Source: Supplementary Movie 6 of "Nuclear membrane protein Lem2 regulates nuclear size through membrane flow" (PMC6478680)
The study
The authors use the fission yeast Schizosaccharomyces pombe to ask how proteins of the inner nuclear membrane, including Lem2, contribute to nuclear size. They compare wild type and mutant cells, with and without perturbations such as cerulenin, an inhibitor of fatty acid synthetase that reduces membrane availability.

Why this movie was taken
It is the untreated wild type control in a set of four movies (wild type or lem2∆, with or without cerulenin). Cells received only ethanol, the drug solvent, 2 min before the first frame. Growth was at 32 °C; the paper's timelapses used a microfluidic chamber. Grayscale shows Cut11-GFP, a nuclear envelope marker; there is no brightfield channel. Single panel, one representative field; each frame is a maximum intensity projection of a z-stack. Frames are 5 min apart, from 0 to 150 min (31 frames, played at 6 per second). Scale bar 10 µm. No clock is printed.

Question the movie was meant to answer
How do the nuclei and the nuclear envelope signal look over 150 min in wild type cells without the drug?

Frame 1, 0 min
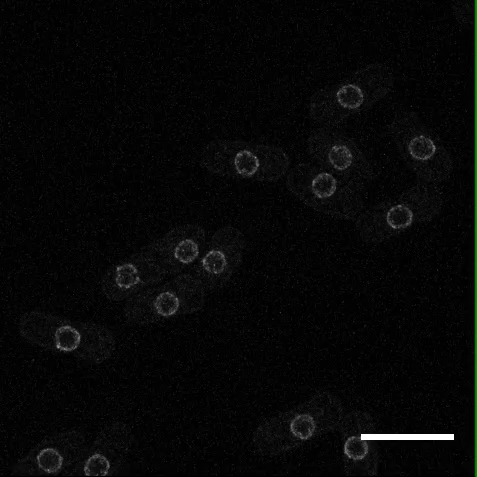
Each rod-shaped fission yeast cell here keeps its genome in a single, roughly spherical nucleus, bounded by a double membrane continuous with the endoplasmic reticulum. Cut11 is a transmembrane nucleoporin, so Cut11-GFP outlines the envelope through its pore complexes, which explains the finely beaded rims; the dots inside the rims are probably pores on the upper and lower surfaces, flattened in by the projection. From other work, the nucleus enlarges in proportion to the cell, which grows at its tips during a long G2. Mitosis is closed: the envelope stays largely intact while a spindle inside elongates the nucleus and splits it in two, which demands extra membrane because two daughter spheres need more surface than one of the same total volume. Cerulenin limits that lipid supply, and Lem2 at the inner membrane is being tested as a contributor to size control; these untreated wild type cells set the baseline.

The population now looks like interphase, probably mostly G2: all fifteen or so nuclei are compact and round, about 2.5 to 3 µm across, most near the middle of faintly outlined cells, with none elongated or dividing. One nucleus has a less regular rim with a brighter bump at its edge, possibly Cut11 gathering at a spindle pole body before mitosis, but a local envelope deformation would look similar.

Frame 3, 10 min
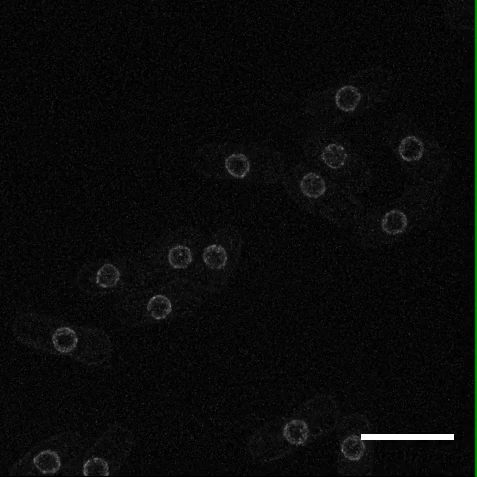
All fifteen nuclei stay in interphase over these 10 minutes, with none elongating or dividing, and each still has a closed, roughly round rim. The nucleus that had the irregular edge now argues against my suggestion of Cut11 gathering at a spindle pole body: its bump is gone by 5 min and no persistent pole focus or elongation follows, so a passing deformation of the envelope is more likely. Another nucleus turns slightly oval at 5 min and is round again by 10 min. In other work on fission yeast, interphase microtubules push on the envelope while centring the nucleus, and similar forces may act here, although cell tilting could contribute.

No nuclear growth is resolvable, as expected: a volume gain of about 5% would widen a nucleus by less than 2%. Several nuclei have moved, but at least partly because whole cells shifted. The slightly weaker Cut11-GFP signal probably reflects bleaching or focus rather than pore loss.

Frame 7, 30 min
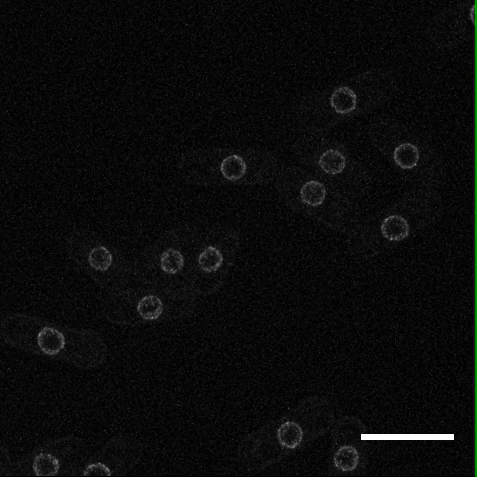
Over these 20 minutes the cells remain in interphase, with no spindle-driven elongation and no division. A few nuclei become slightly oval or angular and change again within a frame or two. The nucleus of the long, clearly outlined cell is widest along one axis around 15 to 20 min and rounder by 30 min, so this is probably passing force or tilt rather than early anaphase.

The nuclei are now growing together: twelve of the thirteen that lie wholly in view are wider than at 10 min, typically by 0.05 to 0.1 µm. Each gain is small, but the shared direction makes it a population-wide enlargement, close to the 3% in diameter expected if nuclear volume follows cell growth in what is probably G2. The long cell, about 12 µm, has one of the largest nuclei, consistent with nuclear size scaling to cell size.

One nucleus shifts nearly 2 µm between 10 and 15 min, then largely settles; its cell appears to pivot, so nuclear transport need not be involved. Rim brightness holds up, arguing against progressive Cut11-GFP loss.

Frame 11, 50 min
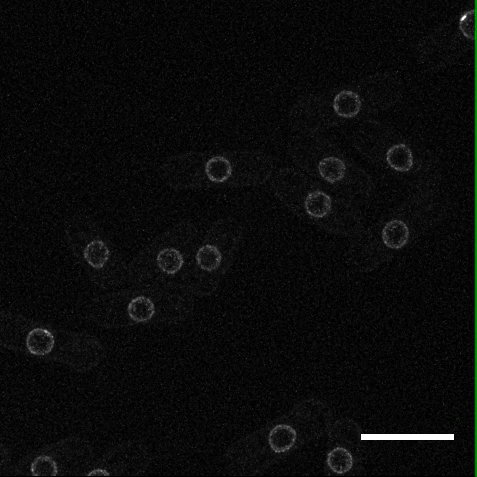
The first cell seems to be entering mitosis. In the partly visible nucleus at the edge of the field, an intense Cut11-GFP focus appears on the rim between 45 and 50 min. In other work, Cut11 gathers at the spindle pole bodies at mitotic onset and helps anchor them in the envelope as they insert to nucleate the intranuclear spindle. The focus is much brighter than the earlier passing irregularity, but elongation must confirm it. The long cell's nucleus also gains a weaker rim spot at 50 min, which could be the same process starting or clustered pores.

The other nuclei remain in interphase, with only fleeting oval shapes, and they keep growing: all twelve that lie wholly in view are wider than at 30 min, by about 0.12 µm, or roughly 12% in volume. That is several times the frame-to-frame scatter of about 0.03 µm, so nuclear growth through what is probably G2 is now clear. Their cells seem to lengthen too: in the long cell, the distance from nucleus to visible tip rises from about 6 to 7 µm, consistent with tip growth and nuclear recentring.

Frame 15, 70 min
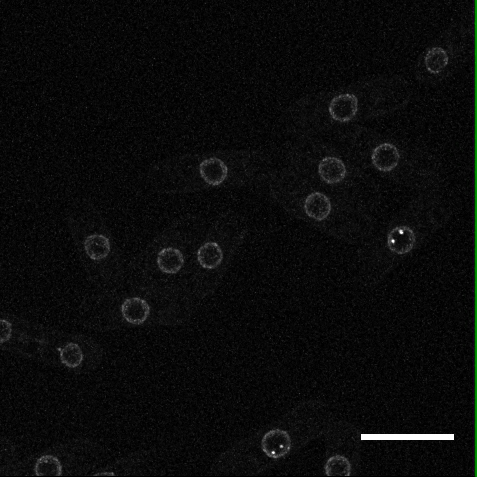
Two cells complete closed mitosis, confirming that both rim spots at 50 min marked mitotic entry. In the long cell, Cut11-GFP forms two foci about 1.2 µm apart at 55 min, then sits on opposite sides of the still-round nucleus at 60 min, as expected when an unseen intranuclear spindle drives spindle pole bodies apart. By 65 min the nucleus is a dumbbell with a narrow bridge; by 70 min the daughters are well separated, one with a nub facing its sister, probably bridge remnant. The edge cell runs about 5 min ahead. Foci are gone once each nucleus elongates, suggesting Cut11 leaves the poles around anaphase, while the rims persist.

The long cell's nucleus, about 3 µm wide, yields daughters near 2.5 µm. Treated as spheres, they need at least a quarter more envelope, probably drawn from the endoplasmic reticulum or new lipid.

At 70 min two more nuclei show paired foci, so they are entering mitosis; one was briefly pointed at 65 min. The others remain in interphase.

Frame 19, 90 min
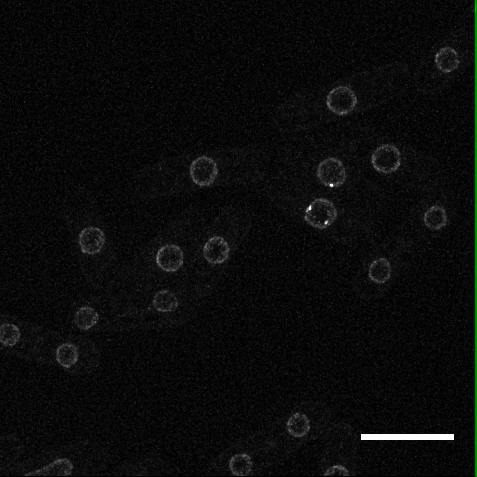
Mitosis is now spreading through the population, with each cell repeating the same sequence. The two cells with paired foci at 70 min carry them to opposite poles by 75 min. By 80 min the foci are gone and each nucleus has become two lobes, both pairs still joined by a thin bridge, so the main stretch takes about 5 minutes. A third nucleus goes from faint foci at 75 min to separate daughters at 90 min, and the nucleus at the bottom edge is elongating. Rims stay continuous, as expected for closed mitosis, and parents about 3 µm wide again yield daughters near 2.4 µm.

In both of these early dividers, the daughters reach 9 to 9.5 µm apart at 85 min, then draw closer to 8.3 and 7.5 µm by 90 min, probably because spindle disassembly ends the outward push.

Two more cells are entering mitosis. One nucleus points toward its new focus at 80 min, perhaps under microtubule force, and has opposed poles by 90 min. The other keeps a single focus, so its poles are unseparated or overlapping in projection.

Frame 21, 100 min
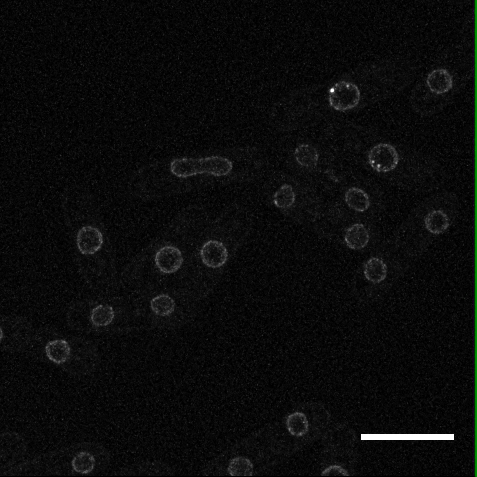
The wave of closed mitosis continues: three more nuclei finish splitting, another is mid-division and two more are entering. The nucleus with opposed poles at 90 min is a pair joined by a thin, beaded bridge at 95 min, and its daughters are nearly 9 µm apart by 100 min. The single-focus nucleus is a smooth oval at 95 min and two daughters about 7 µm apart at 100 min, leaving a faint Cut11-GFP remnant midway between them, probably the last of its bridge. In other work, pores in this midzone keep Cut11 but have lost the basket protein Nup60 (PMC8967992), so the beads may be partly dismantled pore complexes. The nucleus stretching at the bottom edge has also divided: a round daughter lies there at 95 min.

A further nucleus gains a focus only at 95 min, yet by 100 min is a continuous-rimmed dumbbell over 6 µm long with no bright poles, so its early mitosis fell largely between frames. Such rapid stretching probably draws on existing membrane, including the endoplasmic reticulum.

Two large nuclei acquire foci at 100 min, while three undivided nuclei in the other group remain in interphase.

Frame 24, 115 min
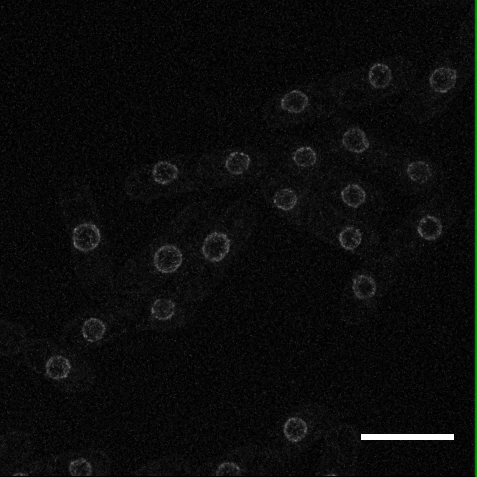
Three more cells complete closed mitosis. The nucleus that was a dumbbell at 100 min is two daughters nearly 10 µm apart by 105 min, with a short Cut11-GFP remnant near the midpoint that is gone by 110 min. The daughters then draw back to about 8 µm, again consistent with the spindle's outward push ending.

The two large nuclei with foci now divide. One is a lemon shape with Cut11 at opposite tips at 105 min, a pair joined by a long thin bridge at 110 min, and separate by 115 min. In the other, foci spread from about 0.8 to 2 µm apart before the nucleus becomes a focus-free capsule at 110 min. Its daughters are apart at 115 min, one with a nub toward its sister, probably bridge membrane being resorbed.

The three undivided nuclei, only briefly oval, are now about 3 µm wide. Similar-sized nuclei have already divided, so they are probably in late G2, but none shows a mitotic focus.

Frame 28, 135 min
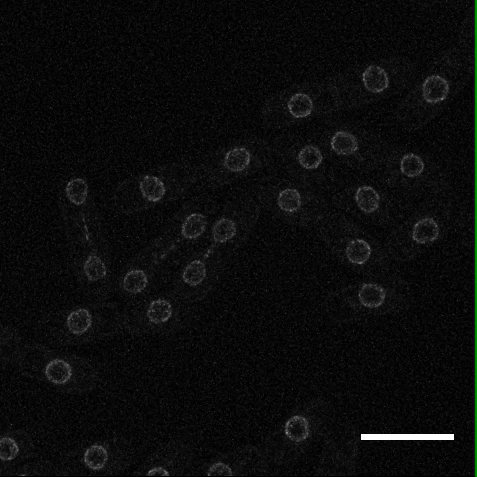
The last three large nuclei in this group complete closed mitosis, supporting the late G2 reading. At 120 min two of them have closely paired Cut11-GFP foci; by 125 min these lie about 2.3 µm apart on still-round rims, as unseen spindles push the poles apart. By 130 min both nuclei are smooth, focus-free capsules 5 to 6 µm long, and by 135 min their daughters are about 8.5 µm apart. The third runs slightly later: two foci of unequal brightness at 125 min, an oval with one visible pole focus at 130 min, then daughters 5.5 µm apart at 135 min. Thin, beaded Cut11-GFP remnants lie between all three pairs, probably traces of bridge membrane and its pores. The smooth capsules and closed daughter rims suggest that membrane supply keeps pace with elongation.

The earlier daughters stay in interphase without mitotic foci and are regrowing: all seventeen that can be followed are wider than at 115 min, by about 0.14 µm. Some of their cells also finish dividing. In the pair whose nuclei split at 80 min, the faint outlines pinch apart between the nuclei and, by about 130 min, the sister cells lie at an angle, so cell separation follows nuclear division by roughly 45 min.

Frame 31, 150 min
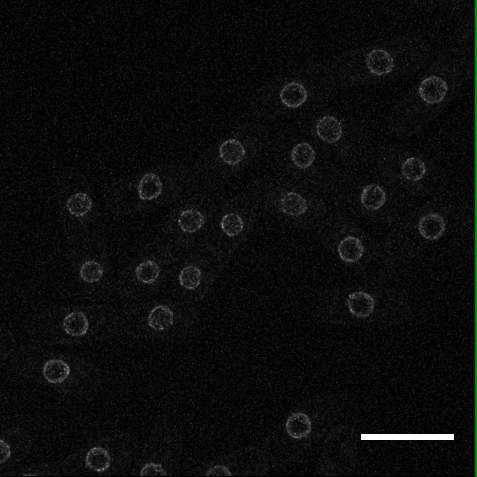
The last three dividing cells finish mitotic exit, and the whole field is back in interphase. All three bridge remnants are gone by 140 min, so the midzone membrane and its pore complexes are cleared or dispersed within about 5 minutes. The two pairs that were about 8.5 µm apart draw in to about 7.3 µm, while the later pair first spreads from 5.5 to about 7.4 µm by 140 min and then largely holds. This similar spacing is consistent with loss of spindle push, probably followed by microtubule centring of each nucleus in its half of the cell. In the oldest pairs the sister nuclei are instead moving apart again, to about 10 to 11 µm, as the daughter cells separate, swing apart and probably grow at their tips. The septa are unlabelled; in other work, S phase overlaps with septation.

The newest daughters are round and the smallest nuclei in view, while the oldest are 0.2 to 0.4 µm wider after growing steadily at about 0.05 µm in diameter per 10 min, so regrowth starts soon after division. No persistent Cut11 focus appears. The field now holds about twenty-seven nuclei, up from fifteen despite a few cells crossing its edges, with smooth, closed rims: the wild type baseline.

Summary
Fission yeast cells enclose the genome in a membrane that must grow with the cell and then supply two nuclei. From 0 to 45 min the cells stayed in interphase while nearly every nucleus widened steadily, by about 0.05 µm in diameter per 10 min, probably through G2 growth. At 45 to 50 min the first nuclei gathered Cut11-GFP into foci, presumably at spindle pole bodies. A wave of closed mitoses followed until about 135 min. Where both poles could be followed, paired foci moved apart on a mostly round rim, then disappeared as the nucleus stretched into a capsule or dumbbell within about 5 min. The daughters often moved 9 to 10 µm apart, and many then drew back to 7 to 8 µm. Parents about 3 µm wide gave daughters near 2.4 to 2.5 µm, which roughly conserves volume but needs about 30% more surface if both are spheres. That membrane probably came from the endoplasmic reticulum or new lipid. Daughter nuclei resumed growth at the parental rate, and the earliest sister cells separated about 45 min after their nuclei. By 150 min every nucleus in view was in interphase.

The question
Untreated wild type nuclei are round in interphase, with a smooth, finely beaded, closed Cut11-GFP rim and only brief oval or angular distortions (0 to 45 min). They divide into two similar, round daughters without lasting envelope defects (60 to 135 min), and about 15 nuclei in view become about 27. Appearance is answered clearly by the frames at 0, 90, 115 and 150 min. Nuclear growth is answered too: the nuclei that could be followed up to division gained about 0.3 to 0.6 µm in diameter, roughly half again in volume, against a frame-to-frame scatter of about 0.03 µm. Absolute size is less certain, because it depends on where the rim is drawn and projection hides height. Faint cell outlines show cells lengthening and separating but do not give a reliable nucleus-to-cell ratio. Effects of Lem2 or cerulenin need the companion movies.

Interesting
1. No cell divided for the first 45 min, then nearly all did within about 80 min. In the larger untreated wild type field of Movie 2, also given ethanol, cells divide from the first frame on, so the solvent alone does not block mitosis. At that field's rate about three divisions would be expected here, so chance, related cells of similar age or handling of this sample could explain the gap. Nuclei that began larger tended to divide earlier, and all reached a similar diameter first, consistent with cells that started below division size. Confidence in the pattern is moderate, in the cause low. Test: many fields with cell length and lineage recorded.

2. Cut11 foci lasted into the first elongation, then vanished, and some pairs were unequal in brightness. Other work places Cut11 at the poles from prophase to mid anaphase (PMC5981266), which fits; old and new poles may recruit it differently. Confidence is fairly high for the loss, low for the asymmetry. Test: faster imaging with spindle pole and tubulin markers, including an age-sensitive pole marker.

3. Beaded remnants between daughters lasted about 5 min. They may be bridge membrane carrying partly dismantled pore complexes; in other work the bridge midzone keeps Cut11 and Nup37 but lacks the basket protein Nup60 (PMC8967992). Confidence is moderate. Test: image Cut11 with other nucleoporins, a membrane marker and a nuclear import reporter every 15 to 30 s.

